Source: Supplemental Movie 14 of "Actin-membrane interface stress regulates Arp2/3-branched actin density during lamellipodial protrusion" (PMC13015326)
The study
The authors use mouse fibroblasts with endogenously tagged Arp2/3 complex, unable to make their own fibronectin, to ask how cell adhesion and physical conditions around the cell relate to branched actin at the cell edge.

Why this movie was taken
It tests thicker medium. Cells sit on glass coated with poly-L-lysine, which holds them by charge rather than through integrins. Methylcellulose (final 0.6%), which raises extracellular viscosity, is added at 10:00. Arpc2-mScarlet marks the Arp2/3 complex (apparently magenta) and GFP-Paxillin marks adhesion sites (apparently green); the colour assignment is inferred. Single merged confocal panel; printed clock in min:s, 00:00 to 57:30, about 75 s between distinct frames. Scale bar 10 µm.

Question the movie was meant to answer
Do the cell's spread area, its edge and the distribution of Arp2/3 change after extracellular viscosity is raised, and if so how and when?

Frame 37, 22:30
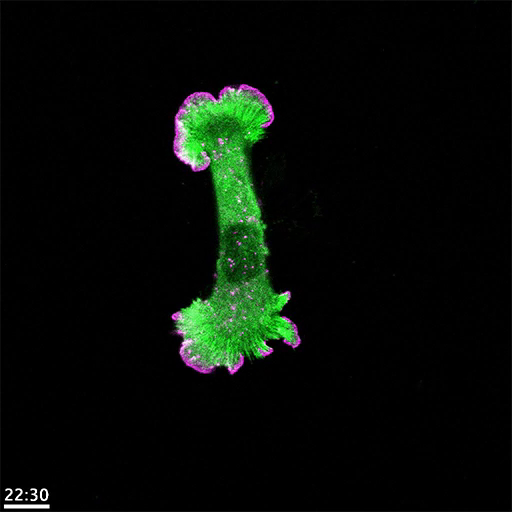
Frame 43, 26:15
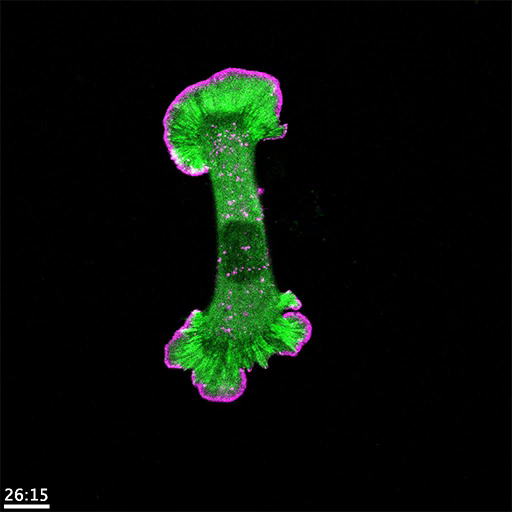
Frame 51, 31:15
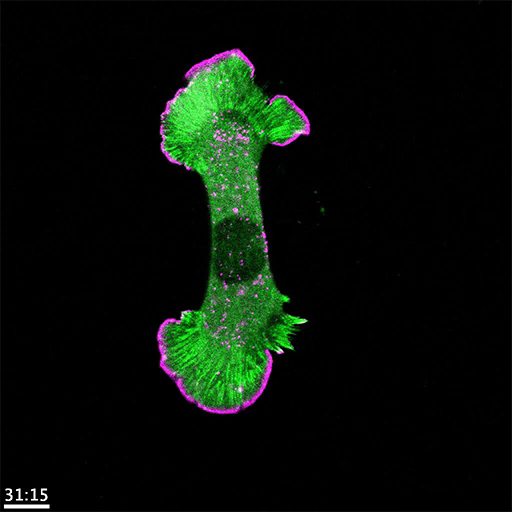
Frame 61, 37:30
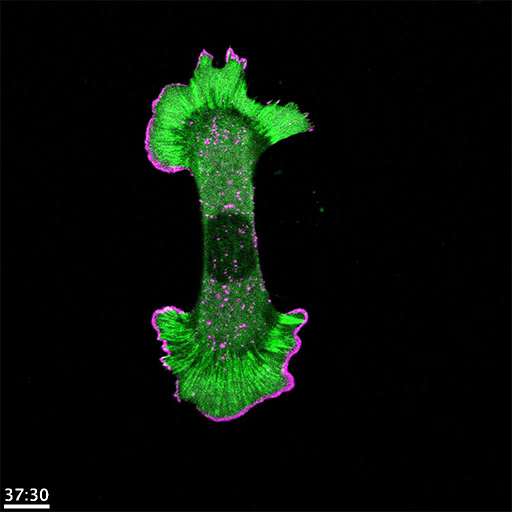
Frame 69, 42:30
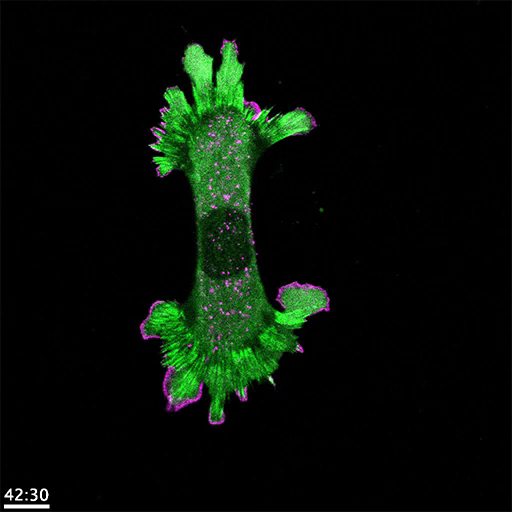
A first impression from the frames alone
Lobes fill with diffuse, bright paxillin shortly before they collapse. Seen: lobes repeatedly change from dim cytoplasm with radial paxillin streaks to a bright, nearly even paxillin signal, then within about one to four frames they lose area and become bare spikes or prongs. At the upper tip, the diffuse signal is already strong at 32:30 to 33:45, while the Arp2/3 rim is still complete. The rim then thins at 35:00 and prongs remain by 37:30. The broad lower fan of 47:30 to 48:45 has dim paxillin and keeps growing. Known: cytosolic paxillin looks brighter where a lobe is thicker, and adhesion disassembly frees paxillin. Inference: the lobe may thicken or lift, or adhesions may dissolve, before branched assembly stops, which would place the failure upstream of Arp2/3 loss. The notes treat diffuse paxillin only as immature adhesion. The upper fan at 26:15 to 28:45 has diffuse areas but survives for several minutes, so the link is not absolute. The lower corner that is diffuse and rimless at 57:30 is an untested prediction.

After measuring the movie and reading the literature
Some cell-edge lobes brighten evenly before collapsing
In one fibroblast spreading in thickened medium, seven of nine edge lobes picked because they collapsed brightened with paxillin before their Arp2/3 rim was half gone, and the Arp2/3 marker brightened inside them too, but most collapses found automatically did not show strong filling beforehand.

Three tests this claim needs are missing: an inert volume marker or z-stack, a second viscosity-treated cell with paxillin, and a measured repeat in Movie 7. The first two are not in the data; no calls remain for the third. The unselected lead test was run and came out against the claim: one time point before the area maximum, collapsing sectors look like stable ones.

What is seen is narrower than the first reader wrote. When this fibroblast spreads in viscous medium, broad lobes later break into prongs. In nine lobes chosen because they collapse, the gaps between paxillin streaks brighten 1.2 to 2-fold, and the Arp2/3 marker, which the reader did not mention, brightens in the same interior 1.25 to 2.7-fold. Paxillin filling reaches half-rise before the rim reaches half-fall in seven of nine, by more than one 75 s interval in only five. The lower-right corner and the upper-left lower lobe are the clearest.

Across the whole cell the link is weak. Only 11 of 35 measurable collapses had Arpc2 filling above 1.2-fold at the area maximum. Filled sectors do collapse more often, 46% against 25%, and filled patches are lost about twice as often, yet most filled sector-frames survive. The average filling peaks at the start of area loss, not clearly before it. Streak contrast predicts nothing, and the early upper fan was bright and even while it kept growing.

Two proteins rising together make release of paxillin alone unlikely. Simple bleed-through is not enough, and focus drift would not empty one lobe while its neighbour fills. Thickening or cytosolic inflow is the simplest reading, at about even odds; breakdown of adhesions and branched actin in place is the main rival. Neither was tested.

One crescent in Movie 7, on poly-L-lysine without methylcellulose, fills evenly with Arpc2 before it splits, but its prongs keep much of their rim, so only part of the sequence repeats, by eye. The untreated control is uninformative, and paxillin in the blebbistatin movie goes the other way.

Figure 5 shows this cell only as end points and outlines; a supplement legend already links falling edge Arp2/3 to falling area. Bera 2022 reports swelling of whole cells in viscous medium. What may be new is the joint filling of some lobes before rim loss. That failure starts upstream of Arp2/3 loss is a possibility from seven of nine chosen lobes in one cell, not a result.

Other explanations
(1) Local breakdown frees both proteins in place (adhesions release paxillin, branches release Arp2/3), 25%. For: streaks fade in some lobes; at frame 50 the upper-left rim broadens into inward puncta before the interior fills at frame 51. Against: filling often begins with a full rim; prongs stay bright. (2) Paxillin-only release, 5%. Against: Arpc2 rises in all nine lobes, at least as much in eight. (3) Fold-up, ruffling or settling into the focal plane, 12%. One plane cannot exclude it; the even texture argues against ruffles. (4) Display, cross-talk or codec artefact, 8%. For: fine-scale red-green correlation of 0.53. Against: matched-brightness test and opposite changes in neighbouring lobes.

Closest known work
PMC13015326 (opened, passages): same cell; rim Arp2/3 rises and falls with spread area; interior filling not mentioned in what I read. PMC9646524 (Bera 2022, opened, keyword passages): up to 0.6% methylcellulose gives a dense Arp2/3 network, NHE1-dependent swelling, RhoA contractility and fewer edge retractions; whole-cell swelling, no lobe-level filling before collapse in those passages. Abstracts only: PMC8942371 (RhoA rises before retraction), PMC12752515 (Rap2 in retracting ruffles), PMC4167701 (filopodia shaft adhesions mature with lamellipodial cycles). Left as possibly new: joint even filling by paxillin and Arpc2, in some lobes ahead of rim loss. Eight title-and-abstract searches are not exhaustive.

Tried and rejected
Lagged cross-correlations: near null. Streak contrast as predictor: AUC 0.49. Average lead before the area maximum: none. Linear bleed-through as sole cause: rejected. Focus or display change: unlikely, neighbouring lobes differ within the frame. Paxillin-only release: unlikely, Arpc2 co-rises. Lower-fan counter-case: withdrawn, box artefact. The fan-corner prediction at 57:30 is only partly testable: between frames 91 and 93 rim cover went from 79% to 0% and area from 1293 to 1052, then the movie ends. Sorbitol measurement crashed; media-7 not measured; both could not be redone, calls used up.

